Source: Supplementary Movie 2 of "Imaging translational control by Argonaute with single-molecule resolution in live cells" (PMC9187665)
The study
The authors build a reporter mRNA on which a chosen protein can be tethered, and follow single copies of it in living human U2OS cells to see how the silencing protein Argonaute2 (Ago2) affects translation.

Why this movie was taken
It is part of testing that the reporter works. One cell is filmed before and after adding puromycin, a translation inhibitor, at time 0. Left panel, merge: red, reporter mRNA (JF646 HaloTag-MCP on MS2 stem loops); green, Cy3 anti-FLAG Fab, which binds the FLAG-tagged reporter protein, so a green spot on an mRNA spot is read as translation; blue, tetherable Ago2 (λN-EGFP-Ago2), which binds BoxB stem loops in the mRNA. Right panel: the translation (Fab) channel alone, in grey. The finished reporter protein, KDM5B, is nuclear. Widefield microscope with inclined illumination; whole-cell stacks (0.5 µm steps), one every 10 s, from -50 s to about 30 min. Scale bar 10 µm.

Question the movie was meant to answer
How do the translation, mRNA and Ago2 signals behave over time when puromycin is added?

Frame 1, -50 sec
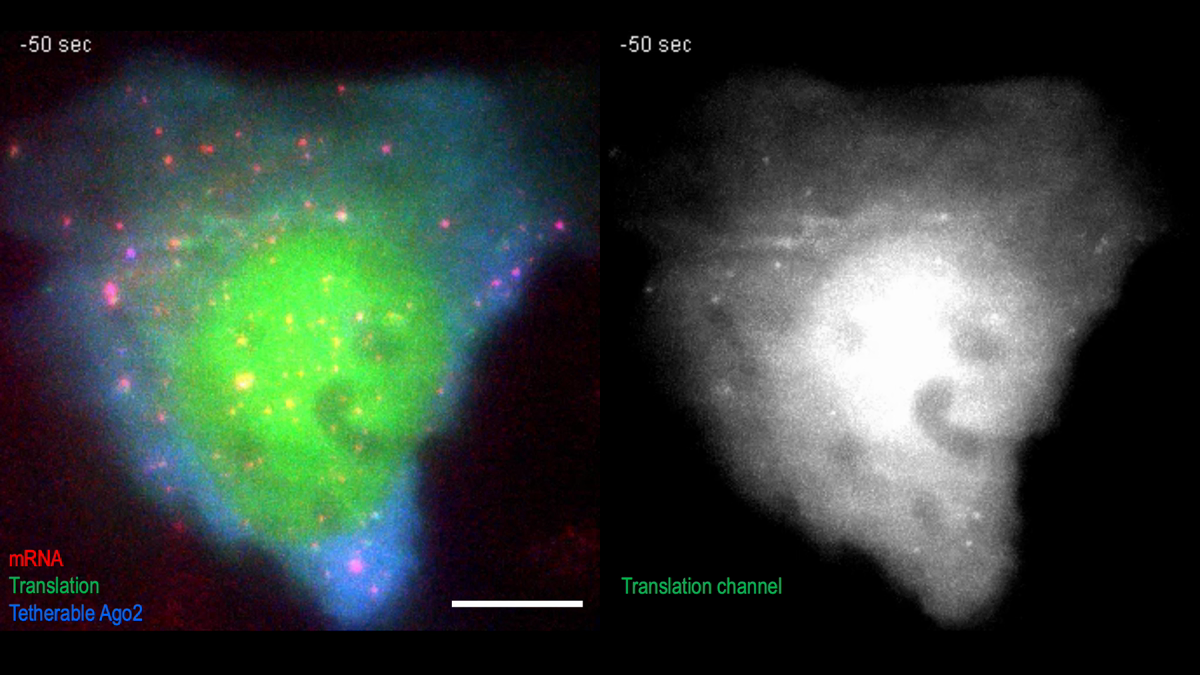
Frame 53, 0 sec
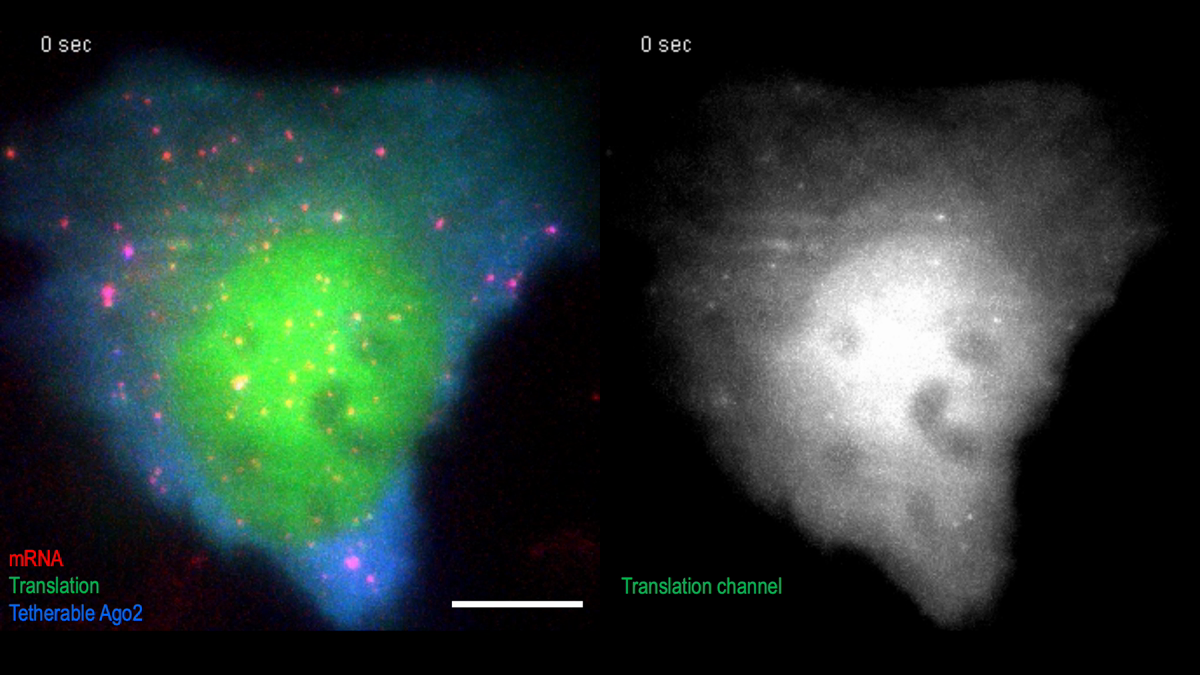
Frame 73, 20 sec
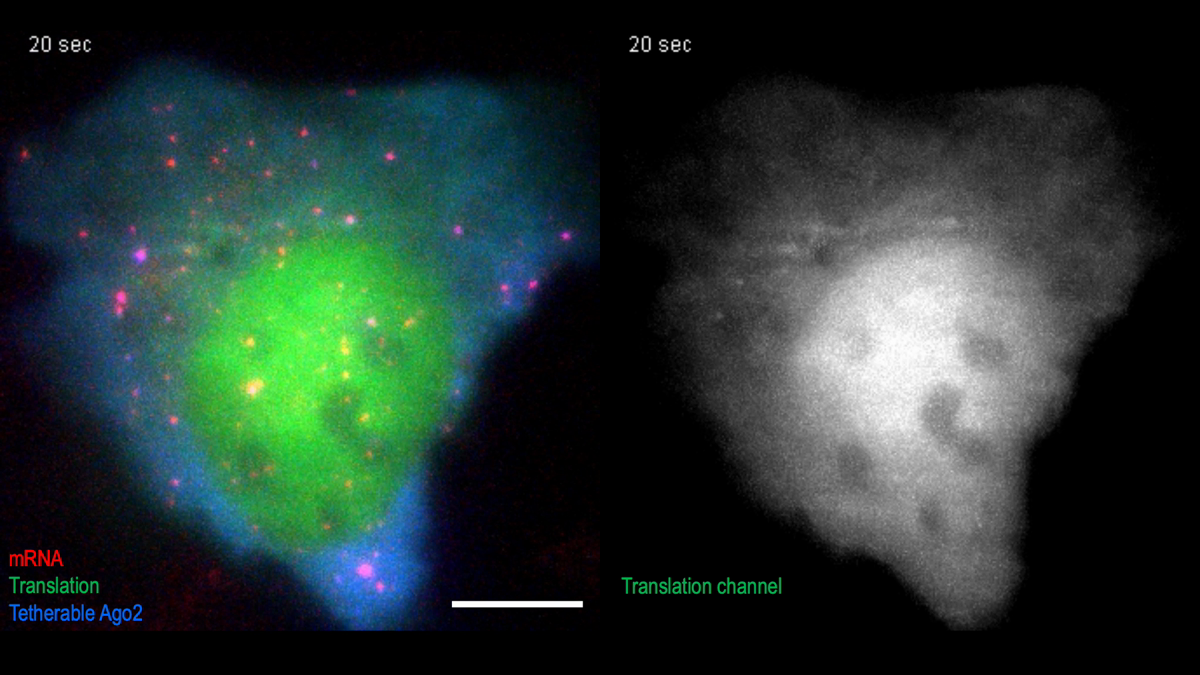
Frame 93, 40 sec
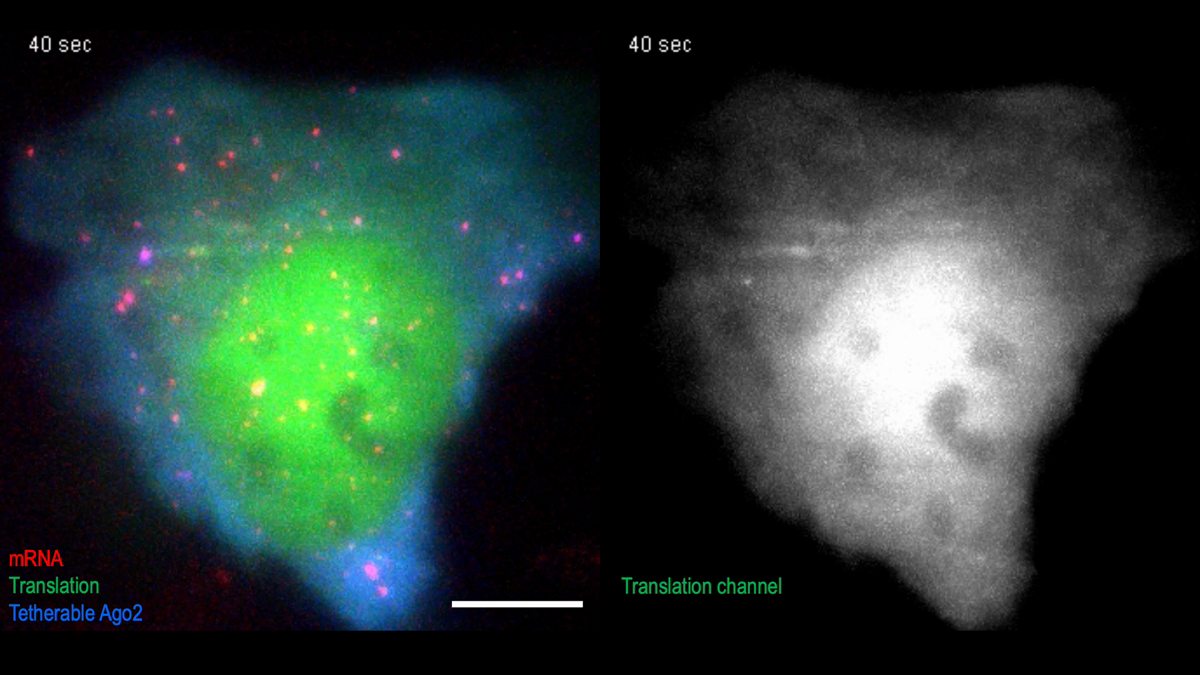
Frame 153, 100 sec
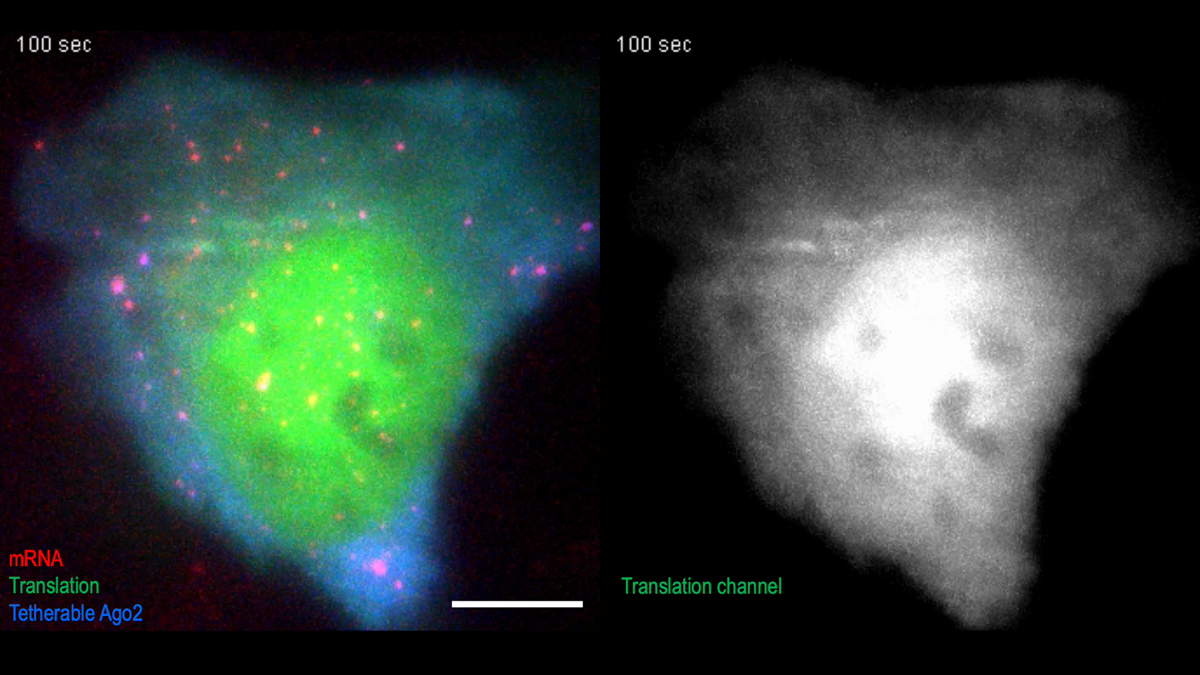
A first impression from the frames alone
MRNA–Ago2 particles gather into fewer compact bodies at separate sites in the same cell. Seen: three particles at one margin become a doublet by 1010 s and a compact body later. At the opposite margin an Ago2-rich body and a neighbour become one spot by 1240 s. A pair near the lower side edge becomes one by about 1270 s. Established: ribosome release by puromycin frees mRNA and can favour P-body assembly. Inference: coarsening of condensates is possible, but a movie of the same study reports clustering of Ago2-tethered mRNAs without puromycin, so the new question is whether ribosome release speeds it. Similar timing at distant sites may be chance.

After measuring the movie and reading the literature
Silenced mRNA clumps join at cell edges
In one puromycin-treated cell, clumps of reporter mRNA and the silencing protein Ago2 joined and stayed together for minutes at two of three edge sites; the paper already reports such clumps coalescing, and whether puromycin matters is untested.

This is one cell, without a vehicle control and with 50 s of baseline. Whether puromycin causes or speeds gathering therefore cannot be tested here. What can be tested is whether clumps join. They do at two of three sites.

Before the drug, the cell already holds bright clumps rich in reporter mRNA and Ago2. At the right margin several meet and part for about 15 min. From about 970 s they form one elongated object that stays single in every frame checked afterwards and grows rounder, aspect ratio 1.72 to 1.14. At the left margin an Ago2-rich body meets a redder neighbour repeatedly and holds it from 1110-1240 s; the ratio falls from 1.49 to 1.14. Fitted separations fall at both sites, but end at 448-591 and 458-629 nm where a single body gives 319-558 nm. Fusion and tight docking are thus not separated.

Several measurements go against simple gathering. The lower-edge event does not hold: small spots are seen beside the large body again and signal shows no lasting step. Another left body begins as a doublet and loses its partner soon after time 0. The joined left body loses about a fifth of its red signal in the last block, with spots nearby. The brightest foci do not become fewer (8.6 to 8.9). Flux doubling at the right shows only that neighbours lie within one aperture, and saturation may exaggerate rounding.

In the paper's plot translation ends within about a minute of puromycin in the Ago2 cell; the joinings here come 16-21 min later. This neither shows nor excludes a drug effect. A harringtonine cell also shows gathering over minutes, some of it reversed, and a cell without drug shows a growing body over hours.

The source paper already states that Ago2-tethered mRNAs cluster and coalesce, plots rising focus intensity with tetherable Ago2 only, and finds P-body markers at such foci. Its puromycin figures concern translation alone. Elsewhere, P-body fusion is described and puromycin raises P-body number.

Verdict: known coalescence, or close docking, of bodies that existed before the drug, seen twice in one cell. What remains is a weak kinetic hint: contacts often fail, and one of two joined bodies rounded over 5-12 min. Raw stacks, more cells and a vehicle movie at 10 s would be needed to take it further.

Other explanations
1. Puromycin speeds gathering: about 10%, untested (50 s baseline, 1 cell). For: puromycin raised P-body number in PMC10088059. Against, weakly: the joinings came 16-21 min after drug; one doublet separated just after it; brightest foci flat; Ago2-positive foci also fall in the harringtonine cell (65.6 to 45.6 over an hour).
2. Tight docking below resolution instead of fusion: about 35% for each of right and left, and compatible with the best explanation as to cause. For: residual separation and early touch-and-part. Against: elongation falls.
3. Chance overlap in projection: about 5% right, 10% left, about 60% for the lower-edge event. Against on the right: one object through about 800 s of movement; on the left about 400 s.
4. Cell-edge movement crowding the bodies: about 25% as contributor. Margins visibly move; not measured.
5. Display artefact: saturation may exaggerate rounding; bleaching or focus cannot make signal rise but do affect dim-focus counts and the later flux fall (undisturbed body also falls, 27,000 to 20,000).
6. Linked timing at distant sites: not supported, 2 events 2-5 min apart.

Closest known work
Nearest: PMC9187665 (source, opened in passages): same reporter, same coalescence, over hours and without puromycin. What is left as new is only a 10 s view of 2 joinings in 1 puromycin cell.
PMC10088059 (opened in passages): P-body fusion and fission noted as seen live; 15 min of 200 µM puromycin raises P-body number; differs by endogenous bodies and number, not joining.
PMC10979015 (opened in passages): tethered SMG7C brings mRNA to pre-existing P-bodies within minutes, also under puromycin; recruitment, not body-body joining.
PMC3088712 (opened in passages): mRNA and RNA-granule colocalisation under puromycin in U2OS; no joining.
PMC10978804 and Drosophila Clu papers: seen in search only, not opened.

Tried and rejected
Bright-focus count as a sign of coarsening: flat. Lower-edge merger at about 1270 s: not upheld. Flux rise as proof of fusion: rejected, because the aperture counts touching neighbours (right reached 38,900 with ratio 1.85 at 580 s, then fell to 32,500 as bodies parted). Harringtonine as rate control: 1 min steps and crowding; brightest foci 7.4 to 6.2; one body's flux 18,900 (10 min), 36,000 (30 min), 18,400 (36 min), identity insecure. Bodies joined at about 9-13 min in Movie 7, with several spots again at 18 min. Separation below about 450-560 nm treated as unresolved. Loss of translation spots was not re-measured here; it is taken from the paper.

